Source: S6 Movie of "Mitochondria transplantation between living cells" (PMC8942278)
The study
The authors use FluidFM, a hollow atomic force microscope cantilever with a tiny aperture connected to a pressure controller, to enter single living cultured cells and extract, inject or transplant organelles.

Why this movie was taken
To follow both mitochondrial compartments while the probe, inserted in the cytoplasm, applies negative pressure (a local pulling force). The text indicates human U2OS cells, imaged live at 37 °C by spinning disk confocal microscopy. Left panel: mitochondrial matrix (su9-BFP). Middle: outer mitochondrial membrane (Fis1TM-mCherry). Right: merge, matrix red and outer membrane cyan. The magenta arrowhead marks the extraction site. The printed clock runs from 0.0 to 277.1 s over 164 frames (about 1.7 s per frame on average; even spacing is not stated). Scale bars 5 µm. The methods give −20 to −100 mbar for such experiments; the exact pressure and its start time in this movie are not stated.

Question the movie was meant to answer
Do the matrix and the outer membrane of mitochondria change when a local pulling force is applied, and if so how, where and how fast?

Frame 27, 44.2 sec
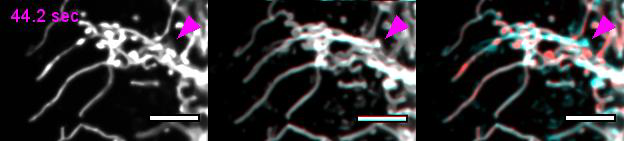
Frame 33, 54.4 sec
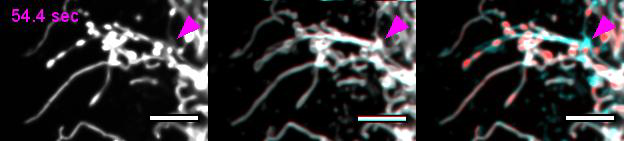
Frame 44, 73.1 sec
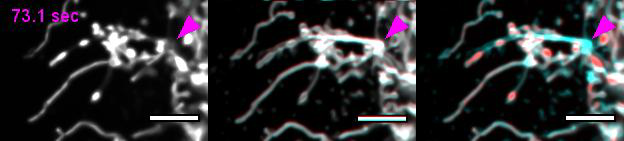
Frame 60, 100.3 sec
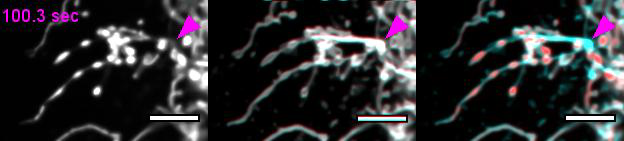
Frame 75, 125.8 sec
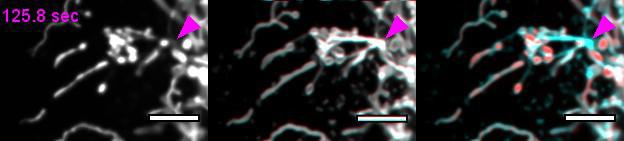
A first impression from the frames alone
A mitochondrion with no visible connection to the pulled network beads briefly and recovers within about 12 s. Seen: at about 80 s its arch flattens and its matrix gathers into swellings while the outer membrane stays even. By about 92 s it is smooth again. It beads while the adjacent long tubule is still almost smooth and before that tubule beads abruptly. Inference: simple tension along a connected mitochondrion does not predict this. Tension could arrive through ER, microtubules or cytoplasmic flow, or a diffusible ionic or osmotic pulse or spontaneous pearling could act. Its ends leave the field, so a hidden link is possible.

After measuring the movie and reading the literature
A bystander mitochondrion briefly beads, then recovers
In one movie, while suction pulled on a nearby mitochondrial network, one mitochondrion with no link visible in the frame straightened, gathered its inner contents into two bright beads for about 10 seconds and became smooth again; the cause was not tested, and reversible beading of this kind is already known.

What was not tested comes first: no file shows this mitochondrion's full length, the pressure trace, or calcium or force in this cell, and there is one event. The cause is therefore open.

Mitochondria are double tubes. When pulled, the inner compartment can bead while the outer membrane stays even; the source paper shows this for tubules connected to its suction probe. Here a mitochondrion at the lower edge, with no link visible in the field, did something similar.

The event is real: 1 event, 1 mitochondrion, 1 movie. Matrix variation rises from about 0.18 to 0.48 within four frames and is back at 0.16 by frame 55, while outer-membrane variation holds near 0.10. Two beads about 2.1-2.6 um apart brighten as the neck dims. The long tubule above beads only at frame 57, after recovery. Limits: summed matrix signal rises about 17%, one bead just saturates, matrix width does not differ between bead and neck, and the outer membrane is somewhat wider at the bead.

The first reader argued that simple tension does not predict this. That is only partly supported. The arch straightens two frames before beading, while a stub at its left end slides out of view, away from the probe. That suits an ordinary local pull better than suction, by inference. Against it, the arch stays straight after the beads vanish and is straight again at frame 67 without beads.

Nor is it shown to be unlinked. Both ends leave the field. A second tubule with a free tip in view at frames 41-44 dips below the edge within about 1-1.5 um of this mitochondrion just before beading, and its own matrix variation rises then, though without clear beads. The paper's S5C, the same cell, cuts both at the same border and skips 80-92 s.

The paper does not report the event; it says beading occurs exclusively under direct flow and follows connected tubules. Spontaneous, reversible matrix beading is already in print (PMC5472732), and a review calls it frequent under physiological conditions (PMC13627768). In S5 and S7, 0 of 12 inspected remote sites repeated it, from a search swamped by motion.

My reading: known reversible pearling, most likely under local tension not necessarily due to suction (about 45%), then a hidden link (28%), suction without a membrane link (15%), an ionic or light pulse (10%). Whole-cell volumes, a pressure trace and many bystanders with suction on and off would decide.

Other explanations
(1) Hidden membrane link to the pulled network, about 28%. For: both ends leave the lower edge; a second tubule from the perinuclear mass, with a free tip in view at frames 41-44, dips below the edge about 10-15 px (1-1.5 um) from this mitochondrion's right end from about frame 46, 2 frames before beading; its own matrix CV rises at frames 47-49; S5C at 102 and 108 s shows both leaving the same cropped border facing each other. Against: the second tubule shows no clear beads. Contact or fusion is not seen.
(2) Suction acting without a membrane link (ER, microtubules, flow), about 15%. For: by the S5C icons suction is on at 37 and 102 s, so probably at 80-90 s (inferred). Against: the long tubule beads only at frame 57, after recovery; the visible shift is leftwards, away from the probe.
(3) Calcium, ionic or phototoxic pulse in this mitochondrion, about 10%. For: known causes of reversible beading (PMC5472732, PMC11853634); summed matrix signal rises 17%. Against: the long tubule stays at baseline, which speaks against a cell-wide pulse only.
(4) Imaging artefact, about 2%: two beads grow and fade smoothly over 5-6 frames while the other channel is stable.

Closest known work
Nearest opened: PMC5472732 (by keyword): spontaneous, repetitive, reversible matrix beading, OMM unchanged in a subset, calcium-dependent, in neurons and other cell types. Same: matrix beads, OMM even, recovery. Left as new: only that 1 such event was caught in a U2OS cell during suction on other mitochondria. PMC13627768 (review, opened by keyword): cites Landoni 2026 for frequent reversible pearling under physiological conditions and Sturm 2025 for a tension instability; no bystander of a pulled network in the passages read. PMC8942278 (source, opened): suction-induced beading of connected tubules in this cell. PMC11853634 (opened by keyword): light-induced reversible pearls in fibroblasts with red dyes; differs in cell type and label. PMC10998583 (abstract only): tensile force can decouple the two mitochondrial membranes; different shape. PMC12586885 (Sturm 2025): tried, not available.

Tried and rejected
Repeated or spliced frame, OMM saturation: rejected. Second beading after pressure-off: CV rises but the images suggest folding and overlap. Automatic bead scans: the S6 event is found (frames 48-56), but among 149 hits in S6, 831 in S7 and 600 in S5, mostly motion or focus as far as inspected; 12 S5/S7 sites viewed, 0 clear repeats. An earlier, looser scan was also motion-dominated. Automatic stub position is coarse (x 56 to frame 44, then 54, 51, 51), so direction rests on the images.

